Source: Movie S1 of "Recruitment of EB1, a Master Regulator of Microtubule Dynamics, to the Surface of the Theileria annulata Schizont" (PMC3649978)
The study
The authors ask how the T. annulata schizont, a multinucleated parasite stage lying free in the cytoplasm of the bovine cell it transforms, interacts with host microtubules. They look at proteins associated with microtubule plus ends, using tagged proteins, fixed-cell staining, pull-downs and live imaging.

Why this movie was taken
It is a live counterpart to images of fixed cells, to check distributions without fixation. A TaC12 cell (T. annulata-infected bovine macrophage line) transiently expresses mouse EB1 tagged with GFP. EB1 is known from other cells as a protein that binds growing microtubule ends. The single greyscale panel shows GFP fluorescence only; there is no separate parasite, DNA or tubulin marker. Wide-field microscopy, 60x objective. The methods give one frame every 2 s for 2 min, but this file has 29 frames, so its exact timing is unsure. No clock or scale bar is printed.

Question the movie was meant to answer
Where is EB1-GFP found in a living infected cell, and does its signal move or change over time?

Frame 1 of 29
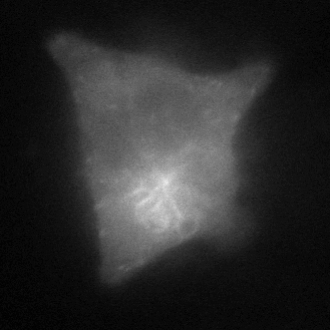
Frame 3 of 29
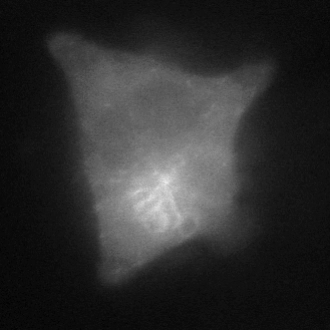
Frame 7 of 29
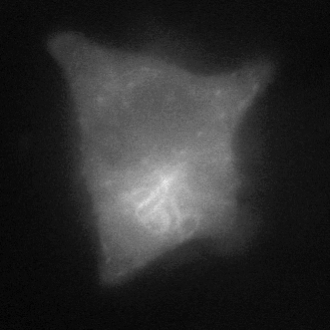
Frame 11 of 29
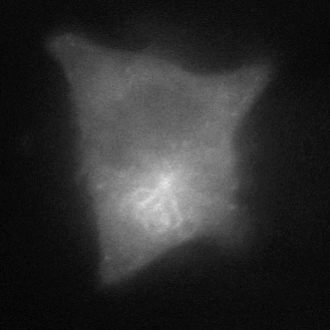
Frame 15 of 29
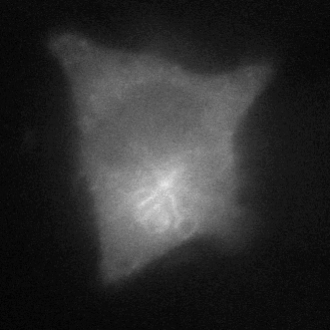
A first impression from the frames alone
EB1-GFP is held on a fixed framework next to the probable centrosome while comets turn over elsewhere in the same cell. Seen: strands, dim gaps and outlines stay in the same places from first frame to last, while flecks outside the patch step outward and vanish. Established: EB1 on growing ends exchanges in well under a second (half-life about 0.24 s, PMC4791250), and EB1 can bind the schizont surface protein p104 (PMC5566832). Inference: the cell has two kinds of EB1 site, transient growing tips and long-lived sites that keep being refilled, probably on the schizont surface or on stabilised microtubules lying on it. A parasite that holds a plus-end protein away from plus ends could capture host microtubules or take up local EB1. The movie has no parasite or tubulin marker.

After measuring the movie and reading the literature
EB1 coats the parasite while comets move elsewhere
In the one living infected cell filmed, the microtubule-end protein EB1 marks a steady bright outline, very probably the parasite's surface, while short-lived EB1 comets move outward through the rest of the cell, which is what the paper says this movie shows.

What cannot be tested comes first. This is one cell in the only EB1-GFP movie of the paper. It has no parasite marker, no tubulin, no uninfected control and no bleaching. The movie can show where EB1 stays and where it moves, but not what it is bound to or for how long.

What is seen is clear, with limits. Averages of the early, middle and late frames show the same strands, curved rims and closed ring, about twice as bright as the upper cytoplasm throughout. Counting each peak once from frame 1, 11 of 22 in the patch keep over half their contrast to frame 29, against 8 of 39 outside. In narrow brightness bands the difference holds for bright peaks (0.63 against 0.23 after 16 frames) but vanishes for dim ones (0.29 against 0.32). The lasting framework therefore means the bright strands, not everything in the patch. Comets are real: 65 tracks against about 13 by chance, 56 moving outward. Sixteen touch the patch, more than any of 200 shuffles gave, so the patch is not a comet-free zone.

The best explanation is EB1 on the schizont surface, at about 0.88. The support comes from other cells. Fixed TaC12 cells show similar EB1-GFP and EB3-GFP outlines with the schizont stained by 1C12. EB1 stays on the parasite when microtubules are lost, and the fragment lacking the microtubule-binding domain is enough. Pull-downs show that p104 binds EB1 through its SKIP motif. Against a simple account, the authors could not displace EB1 from the schizont, so p104 as the ligand in infected cells is likely rather than proven. Stable or bundled microtubules on the parasite may add to the strands: a microtubule aster lies beside the schizont, and EB1-GFP can mark bundles.

The other movies use different probes. A p104 peptide marks modestly lasting outlines at the schizont (median 0.38 kept, against 0.13-0.18 elsewhere). A p104 fragment in COS-7 cells without parasites leaves no lasting patch in the boxes measured (0.14 and 0.09). This agrees with the reading but does not repeat it.

The first reader's words 'held' and 'kept being refilled' go too far. The 0.24 s half-life comes from HeLa microtubule ends, and slow holding and fast replacement on a fixed scaffold look alike here.

The paper already says this. Its title for the movie names both plus-end tracking and schizont labelling, and its Discussion proposes that p104 docks EB1 to help capture microtubules. Later papers extend the surface complex to CLASP1 and CD2AP. Only the exchange rate of EB1 on the parasite remains open, and this movie gives no evidence on it.

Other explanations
1) EB1 on stable or bundled microtubules lying on the schizont: about 0.3 as a contributor, 0.09 as the main source. For: Fig 1B shows a microtubule aster next to the schizont; EB1-GFP overexpression bundles microtubules, though Fig 2D also has p104-CT; faint lasting radial lines leave the focus and several strands point to it. Against: the closed ring; surface binding without microtubules or the microtubule-binding domain in other cells. No tubulin channel, so not excluded.
2) Repeated comets along fixed tracks averaging to a figure: about 0.15 as a contributor, 0.02 as the main source. For: tracks in the patch exceed every shuffle. Against: strands are visible in the sampled single frames at a steady ratio.
3) Organelles excluding GFP, or cell thickness: about 0.03. Against: bright rims and the fixed-cell likeness.
4) Display or compression artefact: under 0.01. Drift is small and comets move through the same pixels.

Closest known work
Nearest: PMC3649978 (source, opened). Same movie, same two EB1 populations, same surface explanation and capture idea. Left over: numbers for persistence in one cell, which add no new biology.
PMC5566832 (opened, selected passages): restates p104-EB1; CLASP1 held at the schizont and followed live; a different protein.
PMC6033098 (opened, selected passages): CD2AP and CIN85 on the schizont through the cell cycle by live imaging; EB1 named in the surface complex in the title.
PMC4117643 (opened, EB1 passages): repeats cell-cycle-dependent EB1 binding through p104.
PMC7002307 (opened, EB1 passages): stable microtubule bundles at the schizont surface, with CLASP1 and EB1.
PMC4791250 (opened, FRAP passages): EB1-GFP half-life 0.24 s on HeLa microtubule ends; no parasite.
PMC2946958 (opened, search terms gave no match): abstract only, schizont associates with host microtubules.

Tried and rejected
Residence time from this movie: rejected, frame interval unsure and no bleaching. Correlation alone as proof: rejected, contrast differs. The peak comparison with only a lower threshold: replaced by narrow bands and one-time counts, which limit the claim to bright strands. Comet-free patch: rejected. Drift, saturation, repeated frames: excluded. Speed in micrometres: no scale.

